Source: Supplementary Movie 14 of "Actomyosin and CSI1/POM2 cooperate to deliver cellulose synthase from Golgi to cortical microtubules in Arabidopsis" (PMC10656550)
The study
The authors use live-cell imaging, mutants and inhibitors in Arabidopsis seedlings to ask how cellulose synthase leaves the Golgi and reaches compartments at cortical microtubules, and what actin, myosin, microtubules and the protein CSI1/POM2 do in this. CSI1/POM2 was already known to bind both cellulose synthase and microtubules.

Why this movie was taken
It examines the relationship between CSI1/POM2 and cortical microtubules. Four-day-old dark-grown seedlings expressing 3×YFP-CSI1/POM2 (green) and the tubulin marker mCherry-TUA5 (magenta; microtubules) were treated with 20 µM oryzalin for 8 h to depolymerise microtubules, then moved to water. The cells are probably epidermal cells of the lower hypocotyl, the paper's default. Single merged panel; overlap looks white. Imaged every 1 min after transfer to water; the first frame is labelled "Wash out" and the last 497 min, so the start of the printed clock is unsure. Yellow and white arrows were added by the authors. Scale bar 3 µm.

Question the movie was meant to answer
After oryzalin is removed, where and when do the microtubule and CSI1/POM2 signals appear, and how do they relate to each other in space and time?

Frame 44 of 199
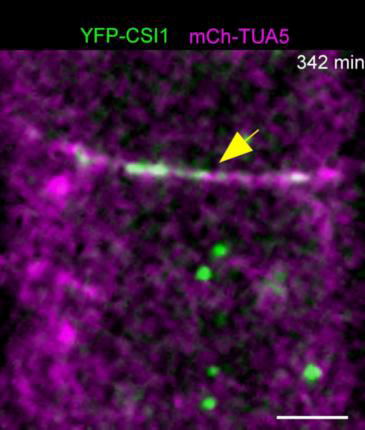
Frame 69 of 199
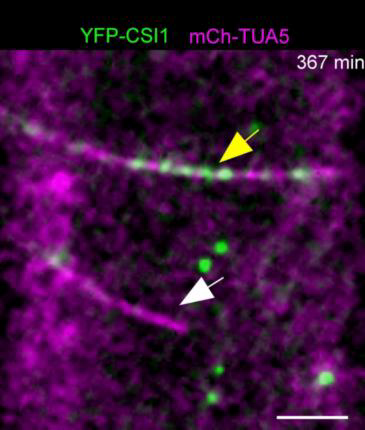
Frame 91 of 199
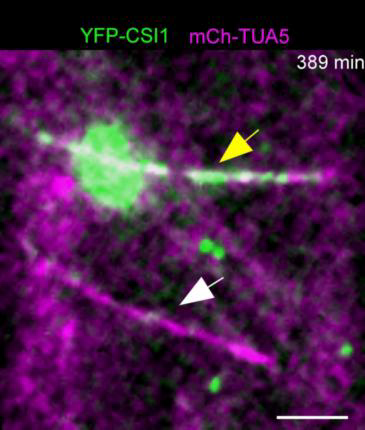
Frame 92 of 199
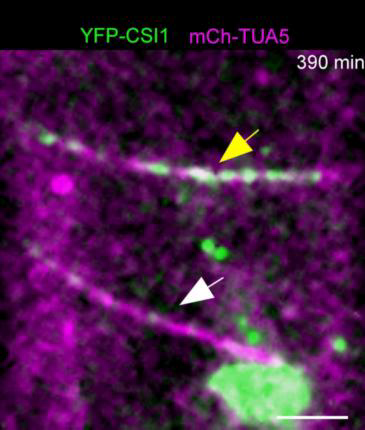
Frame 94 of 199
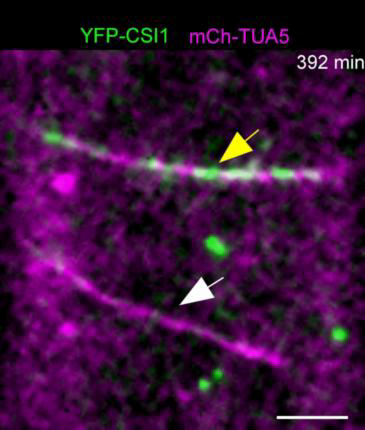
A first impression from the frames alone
A microtubule grows for over an hour at a nearly constant, very slow rate without collapsing. The tip advances at about 0.17 µm per minute, roughly fifteen times slower than the first microtubule's burst in the same cell, with no shortening seen. Plant plus ends normally grow micrometres per minute and alternate with rapid shrinkage. A brighter tubulin segment behind the tip appears to stay nearly in place from about 389 to 400 min while the tip moves beyond it, which favours true end growth over a filament sliding out of the flank. Residual oryzalin near the critical concentration, growth of a minus end, or a capped plus end are candidates. The fast burst half an hour earlier makes a uniform residual drug level an incomplete explanation.

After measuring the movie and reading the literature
One microtubule regrows very slowly without visible collapse
After a microtubule-destroying drug was washed off, one of the two microtubules seen in one plant cell crept across the cell face for about 70 minutes at roughly one sixth of a micrometre per minute with no visible shrinking; the cause was not tested.

What cannot be settled comes first. The identity of the growing end, bleach marks, drug level and a second washout cell are not in these data, so the cause is untested. What was counted is 1 of 2 filaments in one cell and one movie.

That filament does grow slowly and persistently. On a kymograph along its path the front is one diagonal, and the lattice behind lasts to the end. An edge fit gives 0.170 µm per printed minute over frames 48-103, with 0.28 µm residuals; an unconstrained finder gives 0.162. Growth is not strictly constant: 12-frame windows run from 0.09 to 0.22. Small backward steps occur, up to 0.34 µm in one frame and one of 63 five-frame steps of 0.17 µm, within noise. Simulated ordinary instability would scatter the tip by micrometres, but slow, rapid switching comes within 0.33 µm in some runs and is only disfavoured.

Growth at the tip is the likelier reading. Texture behind the tip correlates best at zero velocity, and a synthetic slide was detected. However, background alone correlates about as much at that lag (0.27 against 0.24), so this test is supportive rather than decisive. The tip is sharp and brighter than the lattice behind in 4 of 5 windows, which argues against a focus sweep.

Published untreated plus ends grow at 7.4 and minus ends at 1.1 µm/min, so this end is slow whichever it is. The first filament's burst, 2-2.6 µm/min, argues against a uniform drug level alone, as the first reader said. But puncta move about twice as far per frame in those frames, and the 'Wash out' frame looks adjacent to frame 2, so the contrast may be smaller than 15-fold. CSI1 particles here also creep at about 60-105 nm per frame, against 350-400 nm/min for cellulose synthase. The cell may be slow, or the clock off; a fourfold correction still leaves slow growth. I favour low free tubulin or residual oryzalin, as inference.

The source plots this: the diagonal front in Supplementary Fig. 6b is this filament. The passages I read give no rate. No other movie opened can test it. What is left as new is a number for one filament, of modest interest.

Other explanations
1) Sliding from the flank: disfavoured (texture velocity 0, working synthetic control; stationary texture after arrival), but not excluded: the background itself is correlated at zero shift, the control used brighter late texture, the profile has a shoulder at -0.06 to -0.12, and at longer lags there is a minor peak near +0.16 (0.07 against 0.19 at 0). About 9%. 2) Focus sweep: disfavoured by a sharp tip and by a tip brighter than the lattice behind in 4 of 5 windows (86-115 against 65-89); in 1 of 5 it was dimmer (81 against 92). About 4%. 3) Dynamic instability hidden by 1-min sampling: ordinary rates excluded in simulation; slow, rapid switching not excluded, since individual simulated runs reach 0.33-0.36 µm against 0.28. About 10%, and it would still be net end growth. 4) Timing or scale error: slow CSI1; frame 1 ('Wash out') correlates 0.43 with frame 2, as adjacent frames do (0.40), against 0.10-0.17 at long lags, so the printed clock is doubtful there. Against: Methods say 1 min, and a 4x correction gives only 0.7 µm/min. Filament width of 0.48 µm does not suggest that the scale makes growth look too slow. 5) Minus-end growth: published 1.12 µm/min, faster than here; polarity unknown. 6) Bundle: filament 1 brightens about 2-4x between frames 2-5 and 9, so single-filament status is unproven for either.

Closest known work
Nearest for this filament: PMC10656550 (source, opened in passages and Supplementary Fig. 6): plots the same slow front without stating its rate in passages read. Nearest outside paper: PMC5443160 (opened, passages): untreated Arabidopsis plus-end growth 7.41, plus-end shrinkage 18.7, minus-end growth 1.12 µm/min. What is left as new: a measured 0.17 µm/min with no visible collapse over about 70 min, for one filament after washout. PMC6161165 (opened, passages): CSCs 346-408 nm/min, 397 in 20 µM oryzalin; CSI1 here is slower. PMC3212562 (opened, passages): microtubules nucleate at and grow from newly formed cell edges; same kind of origin, different cells, no slow growth seen in passages read. PMC4188131 (opened, passages): review of dynamic instability. PMC6035287 (abstract only): CLASP suppresses catastrophes even with destabilising agents; mechanism untested here. Unopened lead from memory: Nakamura and colleagues 2004, low oryzalin/propyzamide in Arabidopsis, which could make this already known.

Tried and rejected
Sliding and focus sweep: disfavoured, not excluded. A background-only control for the texture test was not run. Stage drift: filament 1 and the magenta blob stay put by eye. Background decorrelation to time frames 2-6: inconclusive; pair correlations 0.09-0.27 are lower than usual but do not depend on lag. CSI1 leading edge by threshold failed because free puncta and passing bodies contaminate it. First tip finder mislocated some early frames, hence the local fit, which is constrained to ±2.6 µm. Filament 1 tips are dim and poorly fitted in frames 2-4. Other movies as rate controls: too short. Ten literature searches found no open paper with the same result.

